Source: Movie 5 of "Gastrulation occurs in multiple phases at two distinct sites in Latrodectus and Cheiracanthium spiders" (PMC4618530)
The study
The authors follow gastrulation, when some cells leave the embryo's surface and move inside, in living embryos of three spider species. They use timelapse filming with cell tracing, dye labelling and histology.

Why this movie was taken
It is the tracing movie for the yellow sac spider, Cheiracanthium mildei, an unmanipulated species whose germ disc has no sharply defined edge. One whole living embryo (eggs are 0.7-0.9 mm across) is seen from outside, immersed in mineral oil to clear the chorion, in a single panel. There is no fluorescent marker: the cells of the surface layer are seen directly. Colours were painted by hand on individually traced cells: red and pink for one group, yellow and orange for another; uncoloured cells were not marked. Original images were taken every 3-5 min; the movie covers about 21 h in 56 frames, so roughly 23 min per frame if evenly spaced. No clock or scale bar is visible in the first and last frames.

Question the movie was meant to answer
Do the traced cells stay at the surface or leave it, and if they leave, where and when does each group do so?

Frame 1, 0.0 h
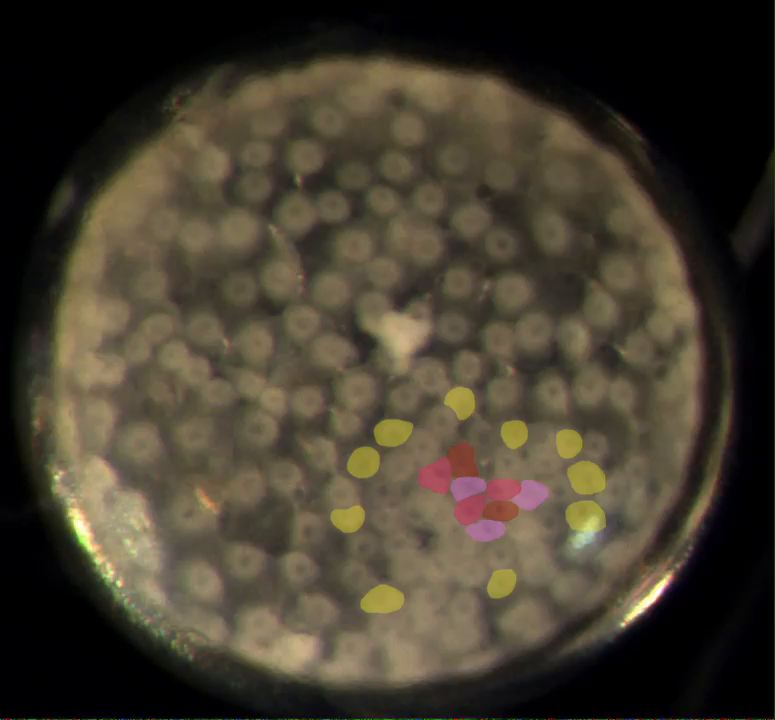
The embryo is a single layer of cells over a large yolk mass, and that layer is now condensing into a germ disc, the patch that will build most of the body. In the house spider, cells at the disc centre go inside at a blastopore and become central endoderm and the cumulus, a migrating group that helps set the dorsoventral axis; cells at and near the disc rim go inside there and become peripheral endoderm and mesoderm (PMC9535882). This species has no sharp rim, so the tracing asks whether central and outlying cells both leave the surface, and where and when each does.

At the start, all the traced cells are still at the surface. Over much of the egg, rounded cells sit apart, each with a darker centre that is probably its nucleus, and dark yolk shows between them. Within the disc the cells are smaller, closely packed and flattened against one another, and density falls off gradually outward, as expected without a defined edge. Eight traced cells form a contiguous central cluster, while ten others lie in a loose ring around it, near the transition to sparse cells. A small dark gap lies beside the central cluster, but whether it is an early blastopore or just exposed yolk cannot be judged yet.

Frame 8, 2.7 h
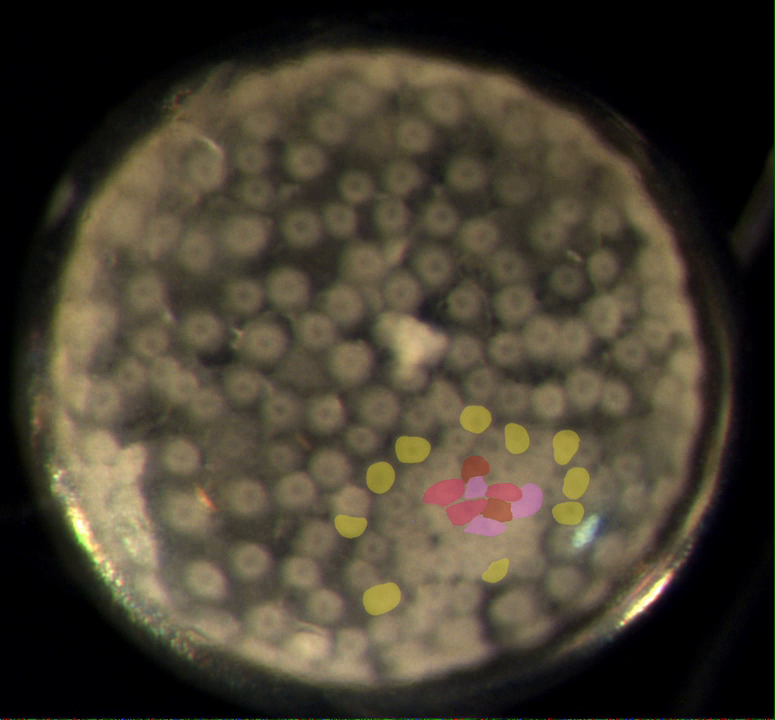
The disc is still condensing: its surface cells are converging and packing together, and no traced cell has left the surface. All eight central and ten outlying cells remain visible. Outlying cells on opposite sides have moved slightly inward, so turning of the whole egg cannot explain it. The tissue between them now looks paler and more continuous, with less yolk showing, while cells farther out stay rounded and separate.

The central cells are also rearranging. One flank cell has stretched and come up against a cell it did not touch before, and the cluster has become more compact along one axis. The innermost cell and one at the cluster's edge now expose less surface, which could be early apical constriction or simply crowding. Two outlying cells have also narrowed to slivers, perhaps because neighbours press against or overlap them.

The dark gap beside the cluster has shrunk to a faint dot. That favours closing of exposed yolk over a growing blastopore, though a small pit remains possible.

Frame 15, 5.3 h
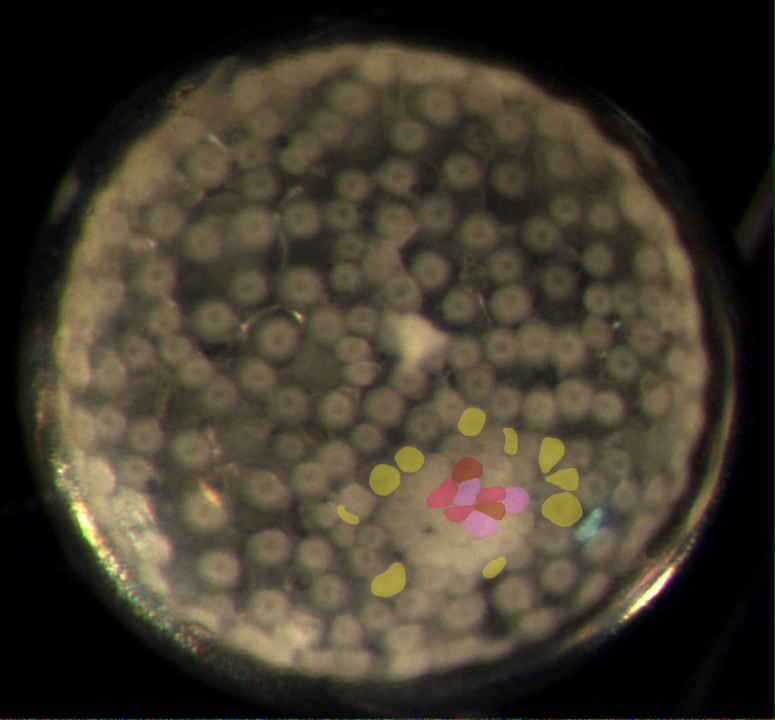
Both groups are still at the surface, but some cells in each now expose much less of themselves, as expected if they are about to move inside. In the central cluster, three cells on its flanks and near its middle have shrunk, and the cluster has shortened along its long axis, mostly in the last hour. The innermost cell has instead widened, so its earlier narrowing was not the start of steady apical constriction. Painted outlines vary a little, and crowding remains possible.

In the ring, the cell beside a rounded, pale neighbour has thinned to a crescent, and another has narrowed to a strip, while a nearby ring cell has spread. Being overlapped would explain the crescent as well as sinking would. Several ring cells have moved inward, and the disc looks denser and paler.

Outside the disc, one rounded cell divided between 3.8 and 4.6 h, so proliferation continues there. No clear blastopore has opened; only tiny dark spots persist beside the cluster.

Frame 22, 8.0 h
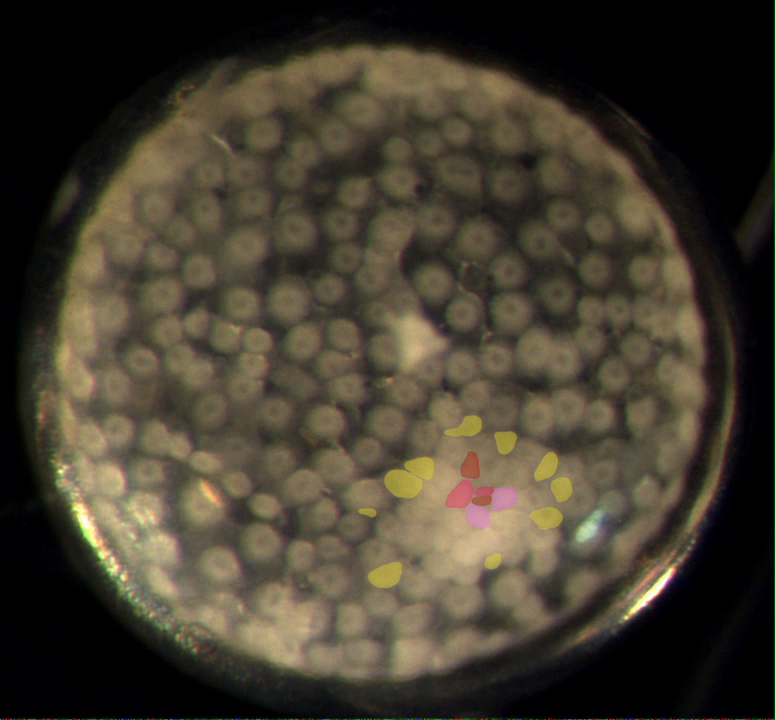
Gastrulation has begun at the disc centre: two of the eight central cells, the innermost one and its neighbour, have left the surface. From about 6 h the narrowed inner ends of several central cells pointed at one common spot, like a rosette, and these two shrank beside it, were slivers or specks at 7.6 h and are gone at 8.0 h. Steady shrinkage makes ingression more likely than lost tracing, probably by apical constriction, though actomyosin is not visible here. Remaining cells close over the spot without a dark hole, so it may be a blastopore that stays closed at the surface. Two more central cells touching it have shrunk sharply and may follow, while outer ones keep broad surfaces, so cells leave in sequence rather than as a sheet.

The dark spots have faded and lie more than a cell's width from this point, so they do not mark the entry site. The disc beside the cluster has grown paler and more opaque, but that began hours before any traced cell left, so it may reflect taller, packed cells or unmarked cells already beneath.

All ten ring cells remain at the surface. The ring cell that was a strip at 5.3 h has broadened again, so its narrowing was not entry; the crescent cell is now a small sliver. Outside the disc, several cells divide between 6.5 and 8.0 h, so the sparse layer is proliferating.

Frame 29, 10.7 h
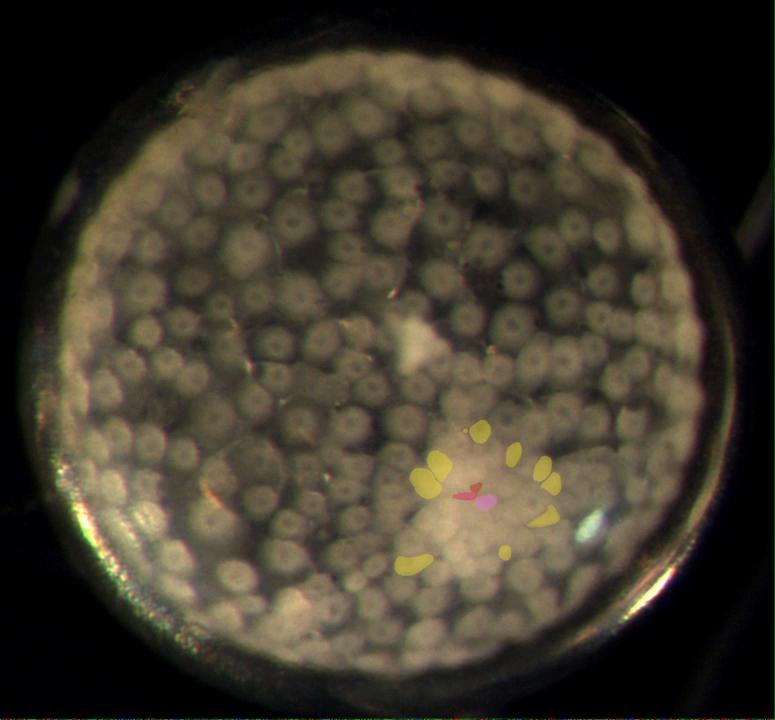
Central cells keep going inside in sequence at the same small spot, and cells are now disappearing from the surface at the disc's outskirts too. Of the six central cells left at 8.0 h, one is gone by 8.4 h, its neighbour by 8.8 h and a third, from the cluster's flank, by 10.3 h. Each vanishes within about half a cell's width of where the first two left, and the cells farther out draw in to meet there. Three remain, and two of these have contracted sharply. Entry is therefore focused on one site, like a blastopore, although neighbours keep closing over it and no open pore shows.

The ring's sliver, once the crescent cell, dwindled and vanished by 8.8 h well away from the centre. Its long decline suggests ingression at the periphery, though burial beneath its rounded neighbour is not excluded. Another ring cell, elongated at 8.0 h, appears as two at 8.4 h, probably by division; one presumed daughter then shrinks to a speck while the other stays much broader. A third ring cell's exposed patch fell to about a fifth by 9.5 h but had mostly recovered by 9.9 h, so a brief loss of exposed area, from overlap or imprecise tracing, need not mean entry.

The remaining ring cells, especially on the side facing the sparse cells, have moved inward, so surface convergence probably helps replace the departing central cells.

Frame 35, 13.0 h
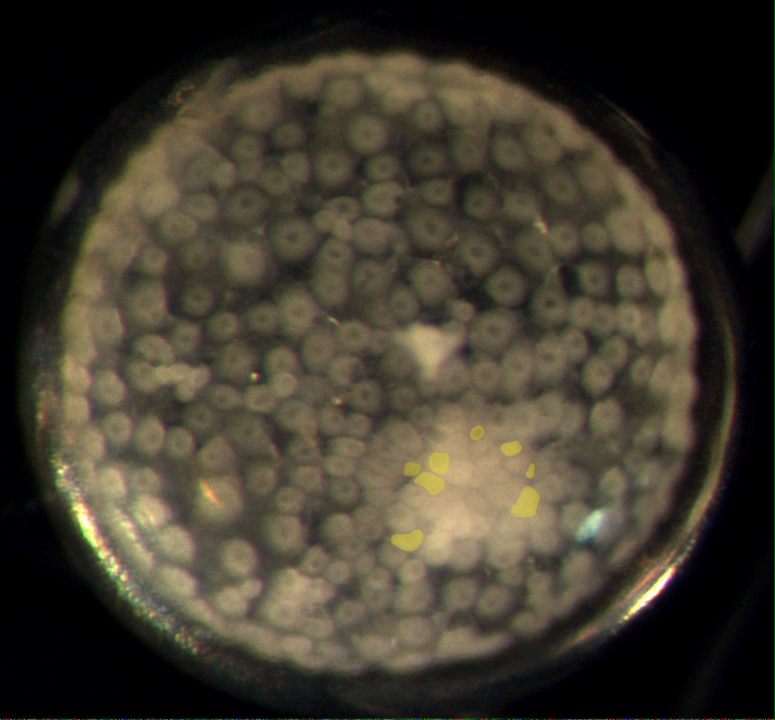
The central group has now completely left the surface. Its last three cells, two of which began at opposite outer ends of the cluster, drew in to the same spot where the earlier ones left and contracted together to specks by 11.1 h; one speck remained at 11.5 h and none by 11.8 h. Unmarked neighbours closed over the spot with no lasting pore. The central cells thus share one entry site that behaves like a blastopore without visibly gaping.

Cells at the disc's outskirts keep disappearing where they are, without first travelling to the centre. The presumed daughter that was a speck is gone by 11.1 h. One ring cell vanishes by 12.6 h and another, already small, shrinks further over about two hours and is gone by 13.0 h, while a third is now a sliver beside a neighbour that has broadened. This repeated decline strengthens the case for peripheral ingression, though overlap by neighbours cannot be excluded from the surface.

Another ring cell appears as two at 11.1 h, probably by division; both presumed daughters persist. The disc's core is paler and the ring around it narrower, consistent with internalised cells accumulating beneath a converging surface layer.

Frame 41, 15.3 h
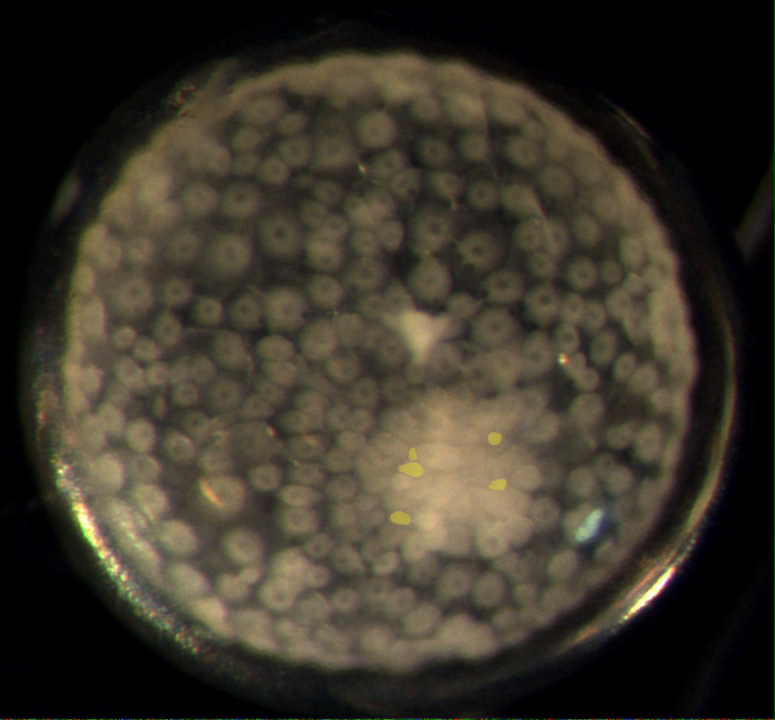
The disc's outskirts are still losing cells from the surface, now with no central cells leaving alongside them. Of the eight ring-derived cells left at 13.0 h, one is gone by 13.4 h. Two others dwindle to specks and are gone by 14.1 h, each at its own place. The first vanished from a moderate size within one frame, so overlap by a neighbour or lost tracing is harder to exclude there.

No more exits follow up to 15.3 h, but all five remaining cells now expose less surface. The broadest has shrunk steadily to a fraction of its former area, and one of an adjacent pair has become a sliver, mostly in the last 0.4 h. Apical constriction before ingression is the likely cause, though crowding probably contributes: cells on opposite sides have drawn about a tenth closer.

The disc is more opaque, as expected if internalised cells are piling up beneath it, and no pore is visible.

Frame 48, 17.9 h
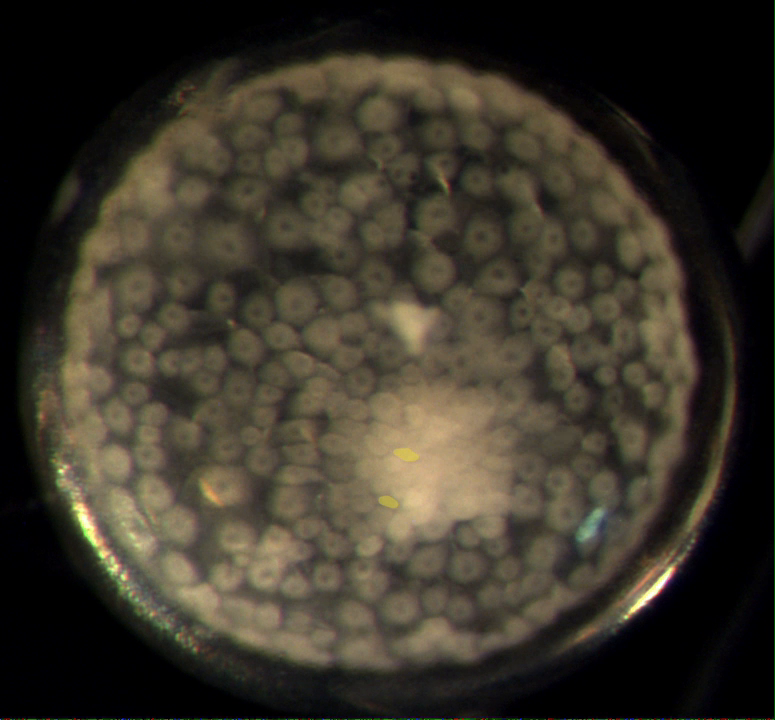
Cells at the disc's outskirts are still leaving the surface, but the pace has slowed: three of the five remaining traced cells exit early in this interval and none after 16.8 h. One, on the far flank from the surviving cells, is gone by 15.7 h from a small but clear profile, so ingression is likely but overlap by a neighbour is harder to exclude. Its flank neighbour shrinks further and is gone by 16.4 h; the sliver of the adjacent pair dwindles to a speck and is gone by 16.8 h, as expected for cells pulling in their outer surface. Neighbours seal each site without a visible pore.

The sliver's partner stays broad and stretches sideways, perhaps taking up freed surface. It and the other survivor keep similar areas to 17.9 h, so their earlier shrinkage was not the start of immediate entry.

The disc's pale core has become smaller in outline as well as denser and more clearly bounded, consistent with a contracting surface over internalised cells. The whole disc also shifts slightly along with the bright patch outside it, so that displacement is not convergence.

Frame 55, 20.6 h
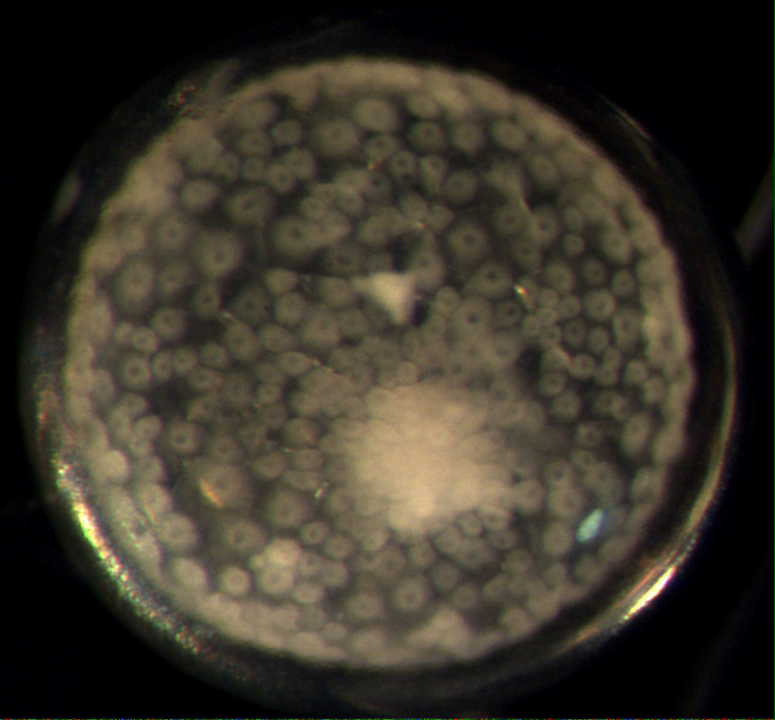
The last traced cells have left the surface, so every marked cell in both groups has now disappeared from view. The two survivors had held much of their area for over an hour, then shrank quickly. The partner of the lost sliver was much smaller by 18.3 h and gone by 18.7 h. The other narrowed after 18.3 h, was a speck at 19.1 h and had vanished by 19.9 h. Both went from the flank of the pale core, without reaching its centre, and neighbours sealed the sites without a pore. This shrinkage favours ingression, probably by apical constriction, over overlap.

Central cells therefore left through one shared spot between about 8 and 12 h, whereas outlying cells left from about 9 to 20 h at separate places in a ring around it. Entry thus has two settings, one focused and early, one scattered and prolonged, though the cells' fates below cannot be seen.

The disc's core is now more uniformly opaque and better bounded, as expected if internalised cells have thickened it. Dark yolk gaps have opened or widened among the sparse cells outside it, and the bright patch has moved nearly a cell's width away from the core, so the surface there is spreading or shifting apart. No migrating cumulus can be identified.

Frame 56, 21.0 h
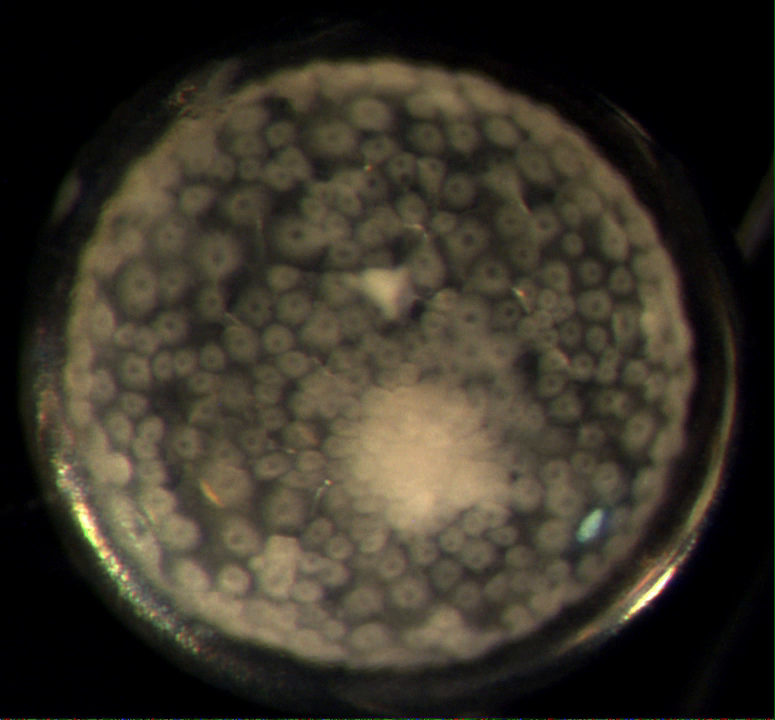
The embryo changes little in this last interval. The thickened core of the disc keeps its size, opacity and boundary, and no traced cell reappears. Traced cells therefore stay out of sight once gone, as expected after internalisation, although the surface view cannot exclude lasting cover by neighbours.

Unmarked cells on the core's flank still lie stretched toward it in closely packed rows, probably because they are still drawn or crowded inward. One flattened cell just outside them looks fainter, perhaps sinking or slipping beneath a neighbour, but one frame cannot decide. Among the sparse cells, one elongated cell has rounded up, and the yolk gap beside the bright patch has narrowed slightly, so these gaps come and go as cells shift.

Overall, the movie supports ingression in two settings: first at one shared spot in the disc centre, like a blastopore that stays closed at the surface, and then over a longer period at scattered places around it. Whether the two groups make different tissues needs histology or molecular markers.

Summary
The embryo starts as one cell layer over yolk. It condenses this layer into a germ disc, then moves cells out of the surface while neighbours close over them. From 0 to about 7 h the disc packed together by convergence and rearrangement, and every traced cell stayed at the surface. Central cells then formed a rosette around one point, shrank their exposed area and disappeared there in sequence between about 8.0 and 11.8 h, the nearest first and the outer ones drawing in to follow. From 8.8 h, outlying cells began to disappear too, each at its own place, until 19.9 h, with a pause from 16.8 h to about 18.7 h. Meanwhile the disc's core became paler and more opaque, beginning before the first traced exit, and its outline shrank by roughly a quarter between about 11 and 17 h, as expected of a contracting surface thickened by internalised cells. Shrinking profiles suggest apical constriction, but actomyosin and the cells beneath were not visible. Cells also divided repeatedly outside the disc, and probably twice in the ring.

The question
Both groups leave the surface. All eight central cells go between 8.0 and 11.8 h, within about half a cell's width of one shared spot, although they began spread over several cell widths. The ten outlying cells, plus two extra cells from probable divisions, go between 8.8 and 19.9 h, scattered around the disc and finally at the flank of its core, without reaching the shared spot. The 0.0 and 5.3 h frames show both groups present, 13.0 h only outlying cells, 17.9 h two, and 21.0 h none. Timing and place are answered clearly for the traced cells: an early focused site and a later ring. The shared spot behaves like a blastopore, but no open pore was seen. Internalisation is answered only partly: repeated gradual shrinkage favours ingression, but cover by neighbours cannot be excluded, and fate is invisible. No traced cell stays to the end, so the movie does not show what share of the disc remains outside.

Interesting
1. Shrinkage did not always commit a cell to entry. A ring strip at 5.3 h broadened by 8.0 h, another ring cell fell to about a fifth of its exposed area by 9.5 h and mostly recovered by 9.9 h, and the last two cells held much of their area for over an hour before vanishing. Constriction may be reversible until a late trigger. Confidence is moderate at best, since outlines are hand-painted and overlap could mimic it. Membrane and myosin imaging, with laser cuts of neighbours, could separate active constriction from crowding.

2. After one probable ring-cell division at 8.4 h, one presumed daughter shrank and was gone by 11.1 h while its sister lasted to about 14 h. Sisters may differ in readiness to ingress, or in local crowding. Confidence is low from one pair. Nuclear-labelled lineage tracing of many divisions would test this.

3. Late in the movie, unmarked cells flanking the core lie stretched toward it in packed rows. The core may pull on its surroundings, or they may be crowding inward. Confidence is moderate for the arrangement and low for the cause. Laser ablation and recoil measurements could distinguish tension from compression.

